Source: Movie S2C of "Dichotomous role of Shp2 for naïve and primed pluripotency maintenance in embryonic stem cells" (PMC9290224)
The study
The authors ask what the tyrosine phosphatase Shp2 does in two states of pluripotency, called naïve and primed. They compare wild-type (WT) mouse embryonic stem cells with cells in which Shp2 is knocked down (KD), in different culture media.

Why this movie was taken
It is one of a set of four, WT and KD cells each in two media. This one shows WT OG2 cells in "LIF only" medium: it has the cytokine LIF but lacks the two inhibitors (of Mek1 and Gsk3β, together "2i") of the standard naïve medium, LIF + 2i. OG2 cells carry GFP (green) under an Oct4 promoter without its proximal enhancer, used as a reporter of the naïve state. Single panel, live fluorescence microscopy, one image per hour; the printed clock runs from 0 to 57 h in the frames used. Scale bar 250 µm.

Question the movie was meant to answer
How do the GFP signal and the form of the cells and colonies behave over time in WT cells given LIF without the two inhibitors?

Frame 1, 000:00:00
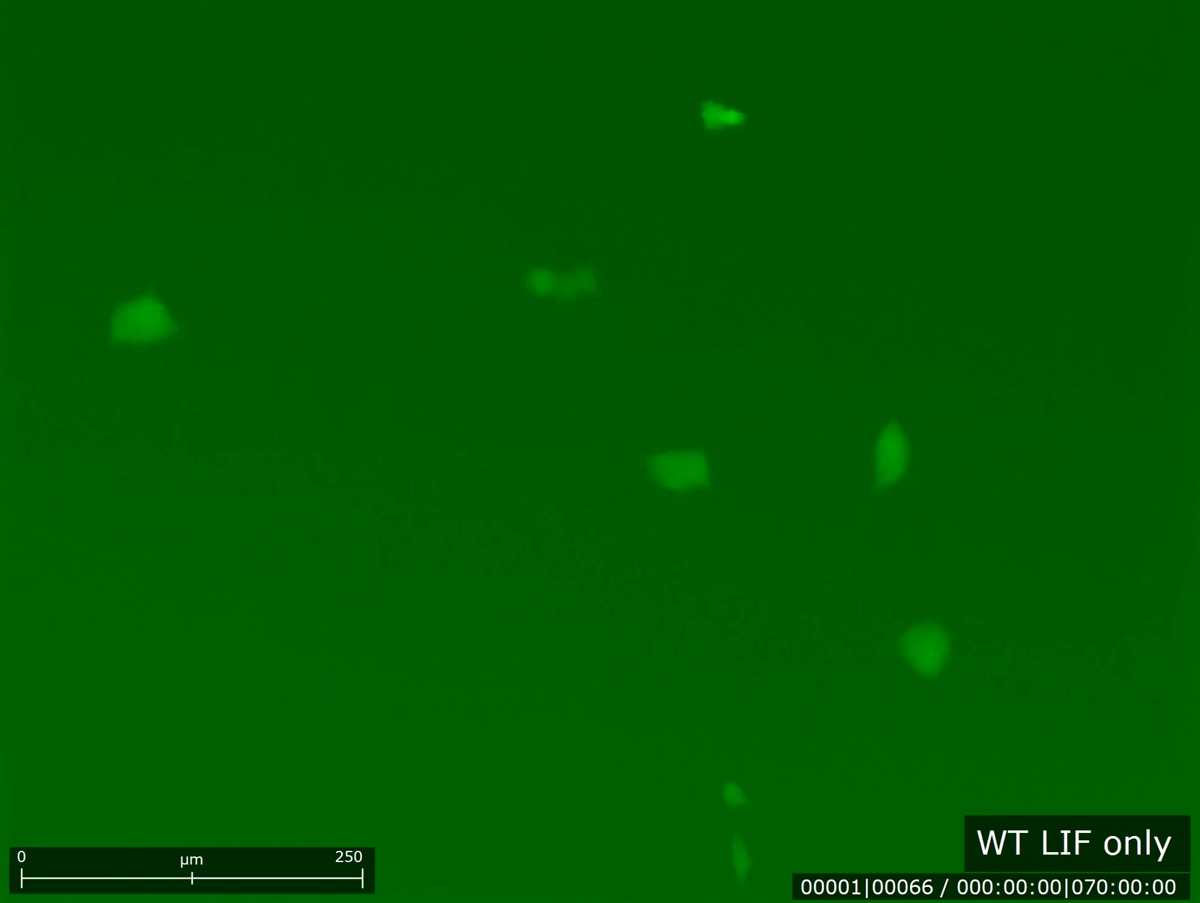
These wild-type mouse embryonic stem cells sit between two opposing signals. LIF acts through gp130 and Jak to activate Stat3, which sustains the naïve network. The cells' own Fgf4, and LIF receptors too, activate Ras–Erk, which pushes them out of the naïve state, and Shp2 is known to help relay that signal. The 2i medium blocks Mek1, and so Erk activation, while Gsk3β inhibition stabilises β-catenin and relieves Tcf3 repression of naïve genes. Without 2i, LIF must hold the state against an Erk pathway that is free to act, with Shp2 intact. The Oct4 reporter lacks the proximal enhancer, so GFP depends on the distal enhancer used in naïve cells. Because GFP is usually long-lived, its loss would trail promoter shutdown.

At the start, the population is sparse and reporter-positive: about eight separate cells or small groups carry moderate GFP, with one small, compact unit brighter. The smallest are about 15–20 µm across, consistent with single cells; patches of 35–50 µm are probably clusters of a few cells, or well-spread cells, since no boundaries or nuclei are resolved. Several have angular or tapered outlines, suggesting adhesion and spreading rather than tightly domed colonies. GFP-negative cells would be invisible here.

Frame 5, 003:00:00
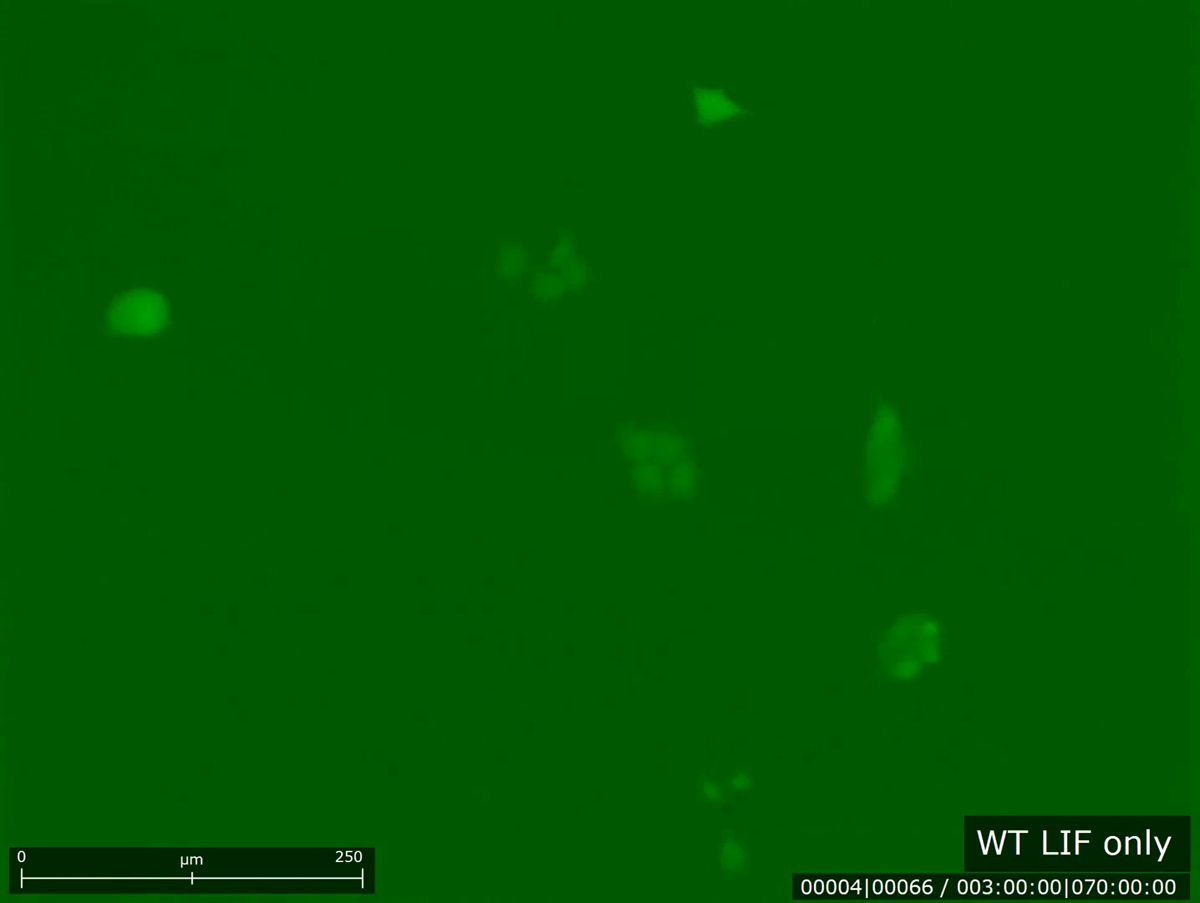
Several clusters are flattening and loosening as their cells gain contact with the substrate, probably because integrin adhesion and actin-driven protrusion are outcompeting the E-cadherin contacts and cortical tension that keep naïve colonies compact. The central patch spreads within the first hour, and by 2–3 h it resolves into at least four cell bodies, confirming that it was a cluster. Another group opens into a separate cell and a loose trio, while the elongated group lengthens from about 50 to 75 µm.

The spread cells look dimmer, but the central group roughly doubles its area, so the same GFP in a thinner layer could explain much of this; three hours is also short for loss of a stable reporter. The left-hand cluster stays compact and bright, so the response is uneven. Near the bottom, one small unit becomes two, by division or separation. The lower-right cluster develops bright spots at its edge, perhaps rounded mitotic or dying cells.

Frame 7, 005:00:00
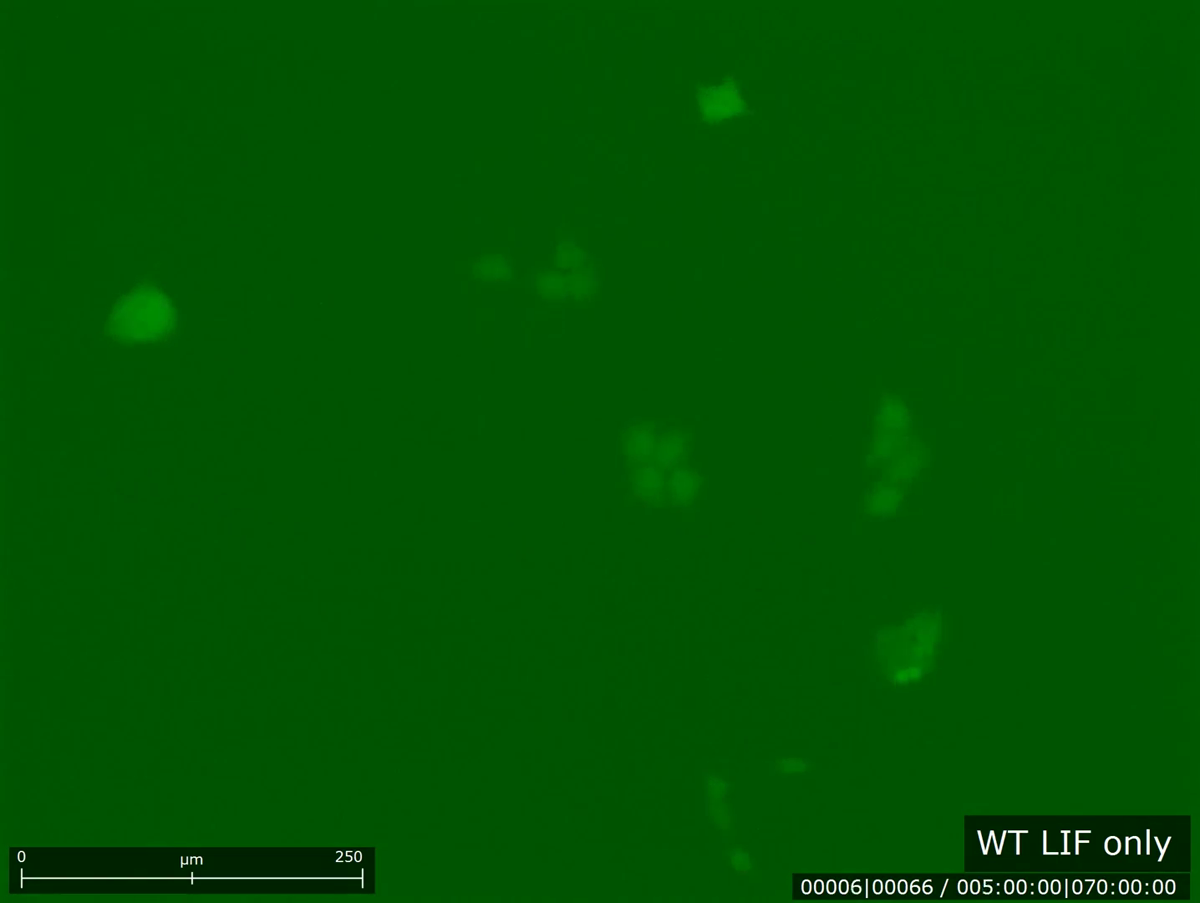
The cells are still exchanging compact packing for spreading and movement, but unevenly. The elongated group loosens into about four bodies by 5 h, as the central foursome did earlier. That foursome stays together without adding a visible cell, so its cells keep contact while flattening. Each rounded bright body is probably the thick nuclear region, where diffusible GFP is deepest, with thin, dim cytoplasm around it.

Motility is clearest in isolated cells: the cell beside the trio draws about 17 µm further from it, at a steady pace over the two hours, and one small bottom cell travels roughly 35 µm in the same time. Erk and integrin–FAK signalling, which Shp2 supports in other cell types, could contribute. Another small bottom unit becomes dumbbell-shaped at 4 h, suggesting division or separation, but its later identity is unclear.

In the lower-right cluster, one bright edge body gives way to two adjacent ones, fitting mitosis or apoptotic fragmentation. The left cluster remains compact and bright, so there is no clear reporter shutdown across the population.

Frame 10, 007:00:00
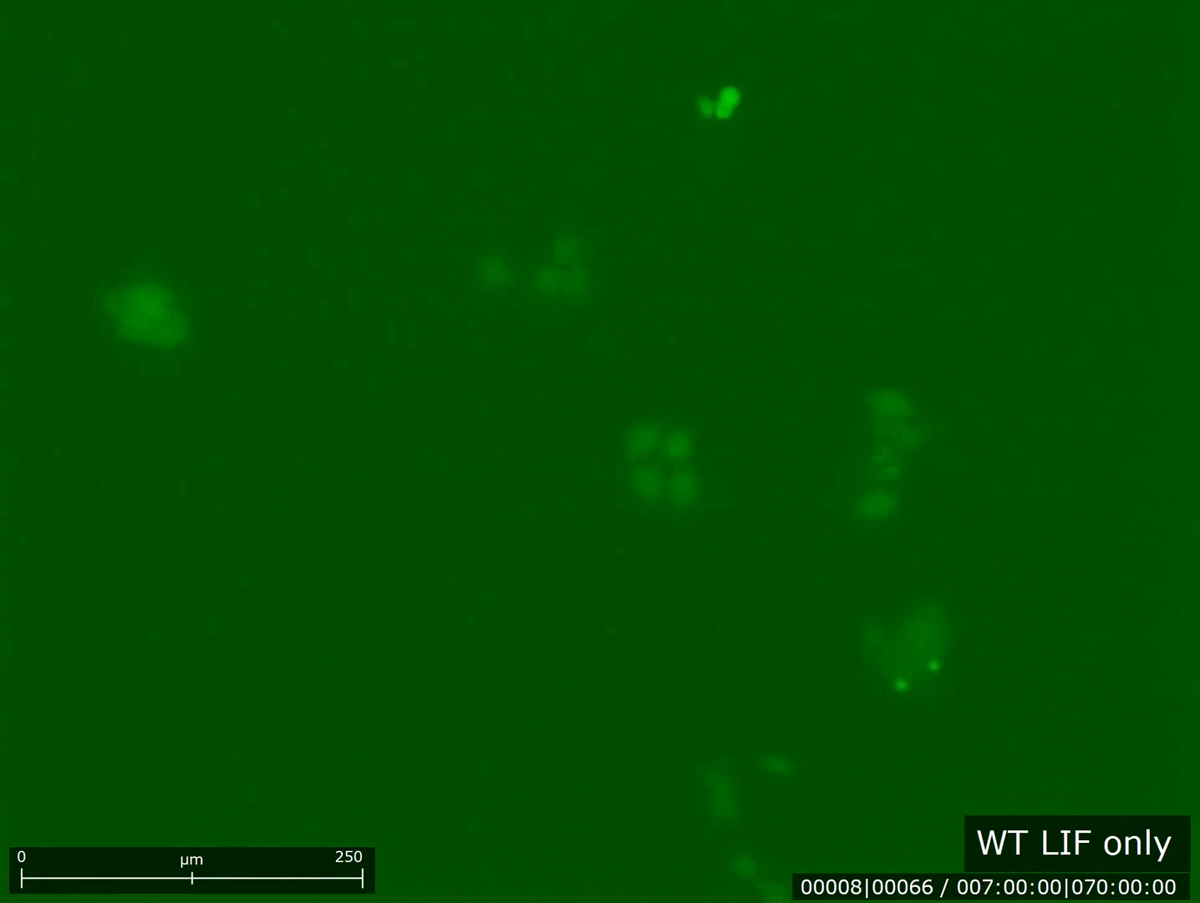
Rounding now interrupts the general spreading, and it is probably mitotic in places. In the elongated group, three middle bodies round up and brighten at 6 h, two of them small and close together as daughters would be; by 7 h the round forms are gone. Cells rounding, dividing and re-flattening within an hour or so would fit, but small fragments remain in the middle, so a death there is possible and the cell count is unclear.

The top group holds its spread, angular shape until 6 h, then contracts into three bright, rounded bodies. Retraction concentrates GFP in a thicker cell, so this need not be promoter activation; division, detachment or early death all fit.

In the lower-right cluster, the two bright bodies move from about 10 to 28 µm apart but stay tiny and rounded, which now favours apoptotic fragments over daughters. The left cluster finally loosens and dims, as thinning would predict, while the central foursome remains four.

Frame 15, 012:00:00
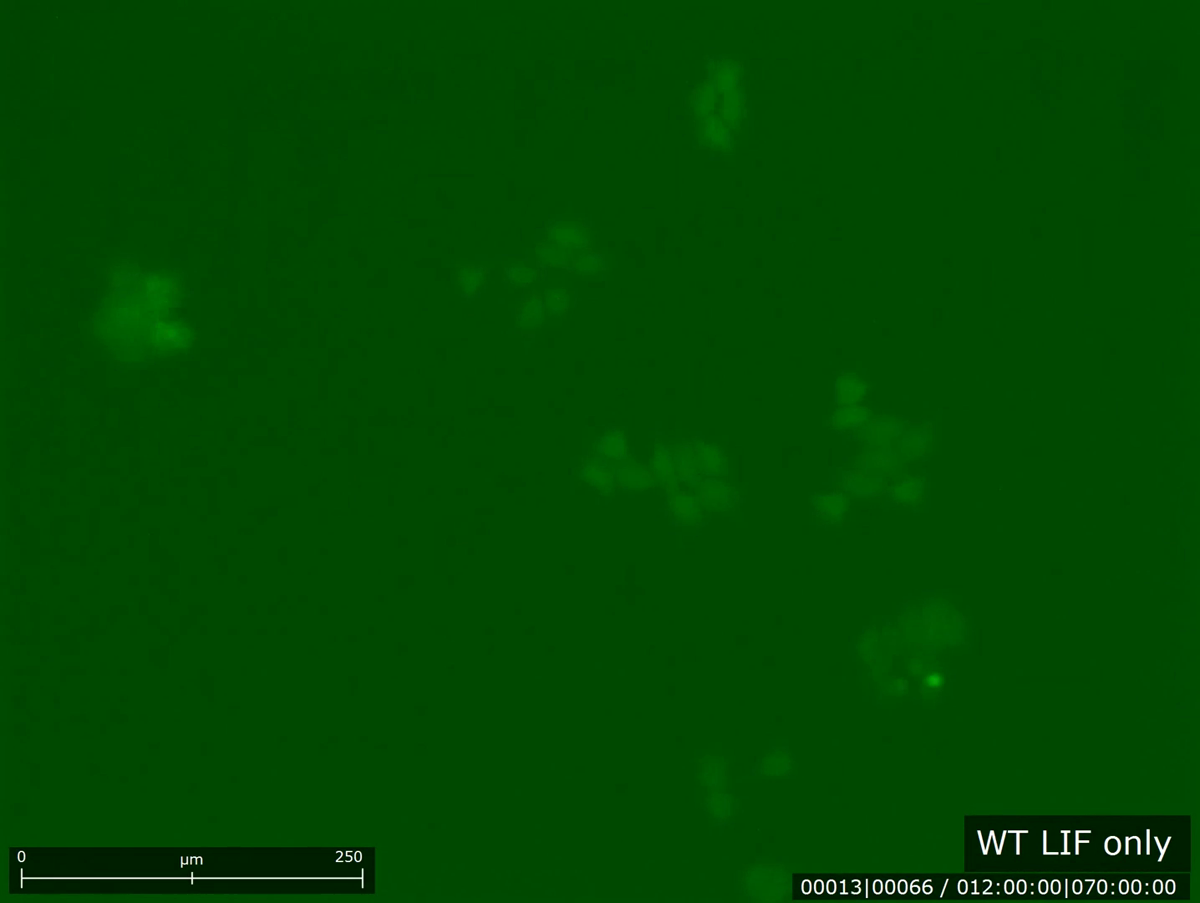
The population is proliferating, and the rounding seen earlier now looks mostly mitotic. In the central foursome, two cells round up and brighten at 8 h; about six bodies follow at 9 h and roughly eight by 12 h, partly split into two subgroups. Such close timing fits sister cells sharing cell-cycle phase, and in other work mouse ES cells cycle in roughly 12 h. The lone cell beside the trio elongates at 10 h and is two by 11 h, its daughters already well apart, while the trio reaches about five. The elongated group also gains cells at both ends. The top group re-spreads into a single flat patch that resolves into four cells by 12 h, arguing against wholesale death there.

Daughters flatten and often separate, so division adds cells without building domes. They look dim, but above background the central and elongated groups each carry about 40% more total GFP than at 3 h, so partitioning and thinning explain the dimness better than promoter shutdown. The left cluster has flattened since 6 h, roughly doubling its footprint, yet holds a cohesive, rounded outline, with bright, perhaps mitotic, bodies appearing at 11–12 h. The lower-right bright dot persists without spreading, still favouring apoptotic debris.

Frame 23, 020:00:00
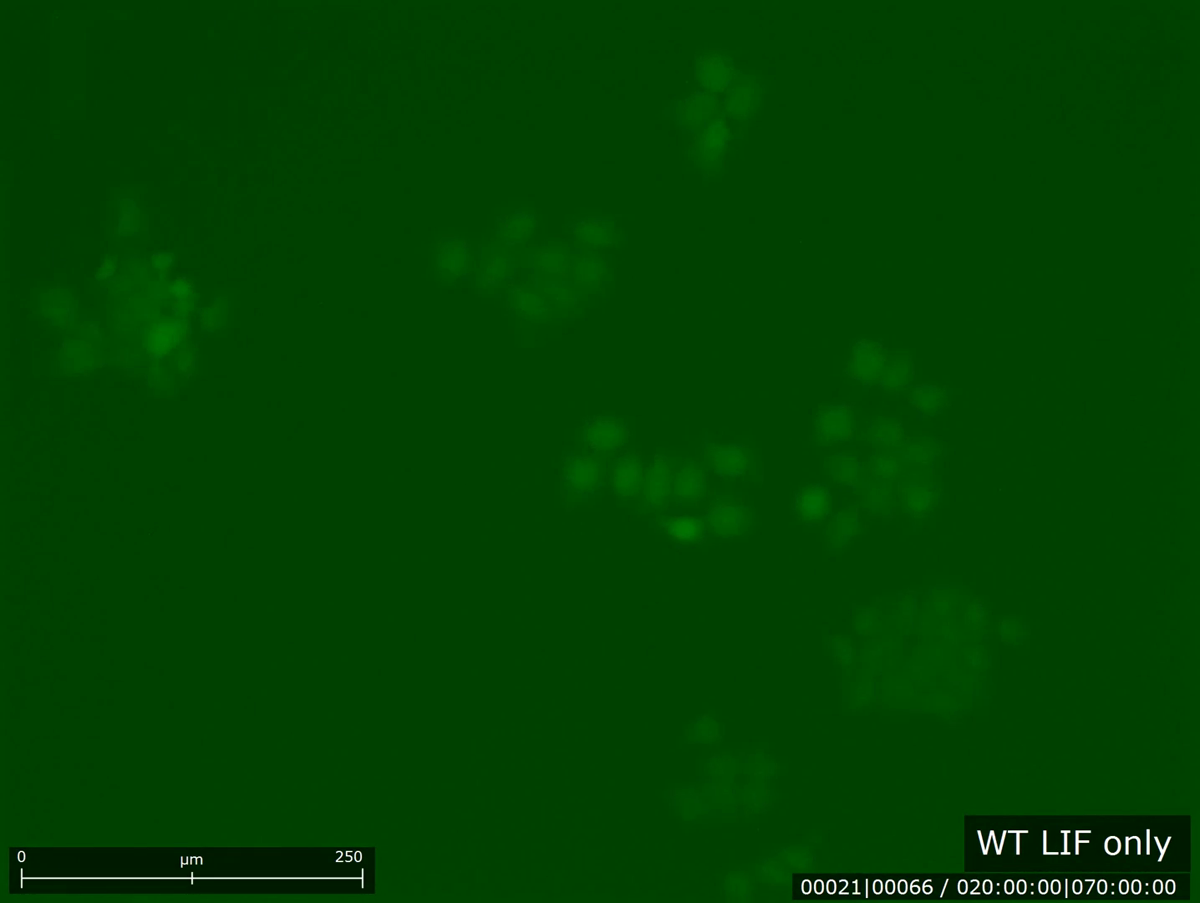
The cells keep cycling, and the former elongated group now has the clearest division wave. A flat cell gives way to two small bright bodies at 17 h; by 18 h that pair has re-flattened and about three neighbouring flat cells are replaced by a cluster of some six small bodies, which spread in turn by 19 h. This comes about 11–12 h after rounding at 6 h in the same group, which supports mitosis rather than death then. A cell also rounds up in the group around the former trio at 13 h, and small bright bodies appear among the bottom cells at 15 h. The central group changes little in number, but one cell brightens at 19–20 h, about 12 h after its last division wave, so it may be re-entering mitosis.

The left colony, slowest to open, keeps broadening as one cohesive patch until 17 h, then breaks into separate cells: bright bodies appear at 17–19 h, and by 20 h dim cells surround it. Mitotic loosening followed by outward migration would fit.

The lower-right dot becomes a pair at 13 h and is replaced by a flat cell by 14 h, so mitosis is now at least as likely as the debris I favoured; another bright body there stays compact from 13 to 17 h before fading. That colony has become a broad, dim sheet with about half the GFP signal of the central cells, suggesting stable differences in reporter level rather than general shutdown.

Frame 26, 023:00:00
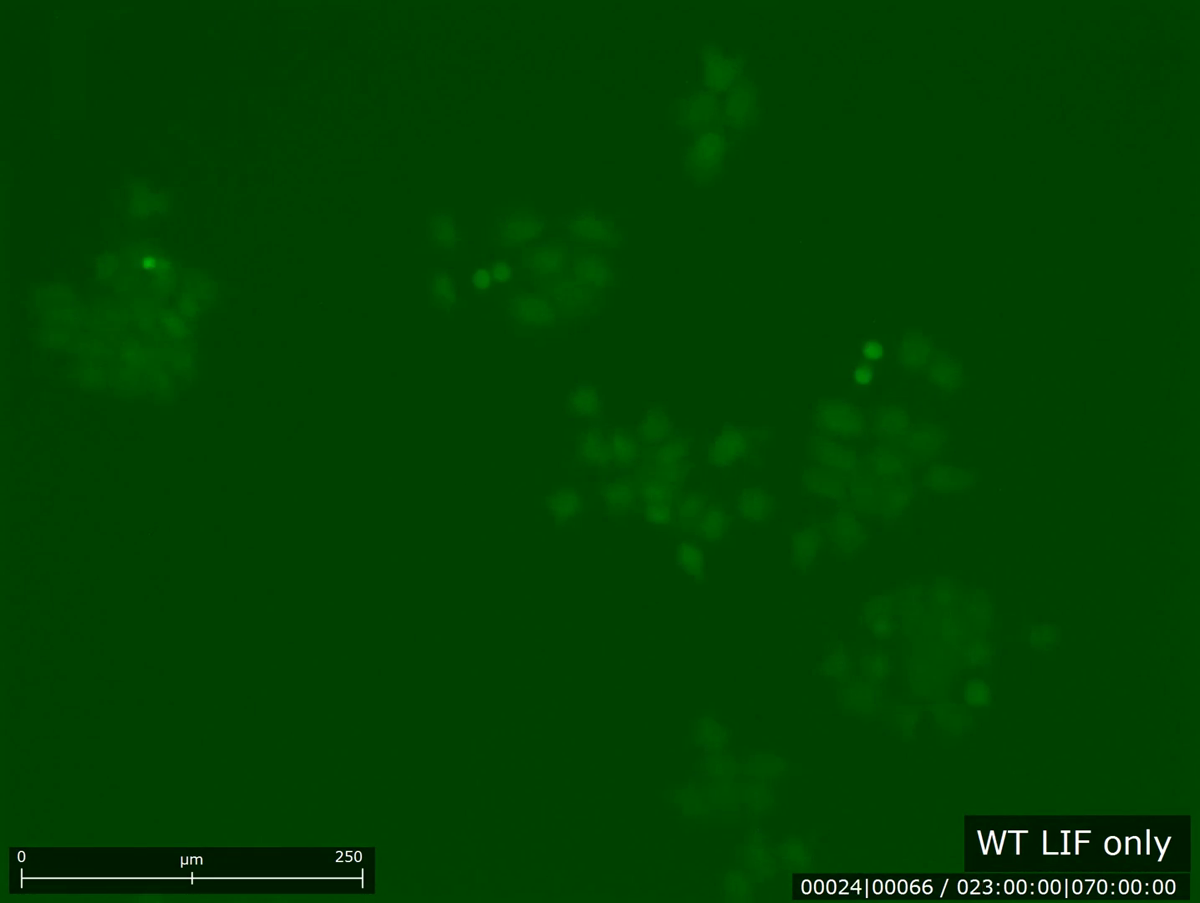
The central cells are going through a second wave of division, confirming the mitotic entry suspected at 20 h. About eight bodies become roughly fourteen by 23 h: two neighbouring bright pairs appear at 21 h, other cells round up at 21–22 h, and nearly all have re-flattened by 23 h. The previous wave began at 8–9 h, so these relatives share a cycle of about 12–13 h, with little sign of slowing without 2i. Daughters also appear in the neighbouring group on the right and in the former trio, where one new pair has already moved about 40 µm apart by 22 h. The top group, by contrast, has stayed at four cells since 12 h, so cycling is not equally fast everywhere.

The left colony completes its opening into a dim sheet. Its one tiny, intense body persists from 21 to 23 h without spreading, so it is more probably a dying cell or fragment than a mitosis.

Rounded cells still concentrate clear GFP, then dim as they flatten, so thickness explains most of the flashes. Above background, the central group's total GFP has nearly doubled since 12 h, in step with its cell number, so new synthesis is keeping pace with dilution by division.

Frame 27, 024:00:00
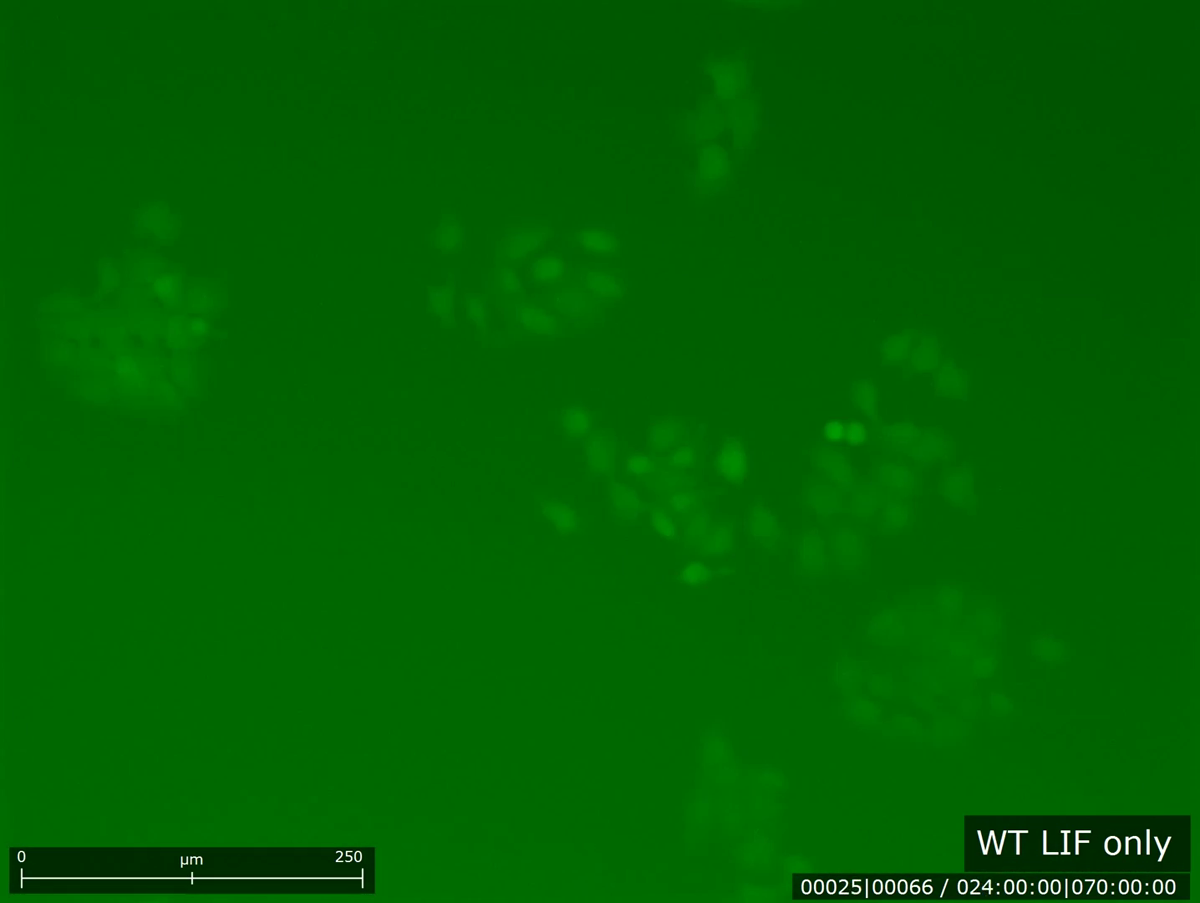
The mitotic cells of the last wave are finishing and spreading again, while one more cell divides. In the right-hand group, a flat cell at the upper edge gives way within the hour to two touching round bodies, a likely daughter pair. The earlier pair above it has flattened, as has the pair in the former trio. The central group stays near fourteen to sixteen cells. One of its lower cells now has a thin process about 20 µm long, either a protrusion or a retraction fibre, so these cells remain adhesive and probably motile.

The left colony's tiny, intense body is gone, and a broader, softer cell lies close to where it was. Debris could have been washed away, but a cell re-flattening after mitosis is also possible, which weakens my reading of death.

The reporter has not surged: cell-free areas brighten by about as much as the cells, and all groups shift together by about 10 µm, which suggests handling with a change to fresh, more fluorescent medium. The signal of each group above background is essentially unchanged across the step, so the extra light is added by the medium and the cells' GFP remains comparable before and after.

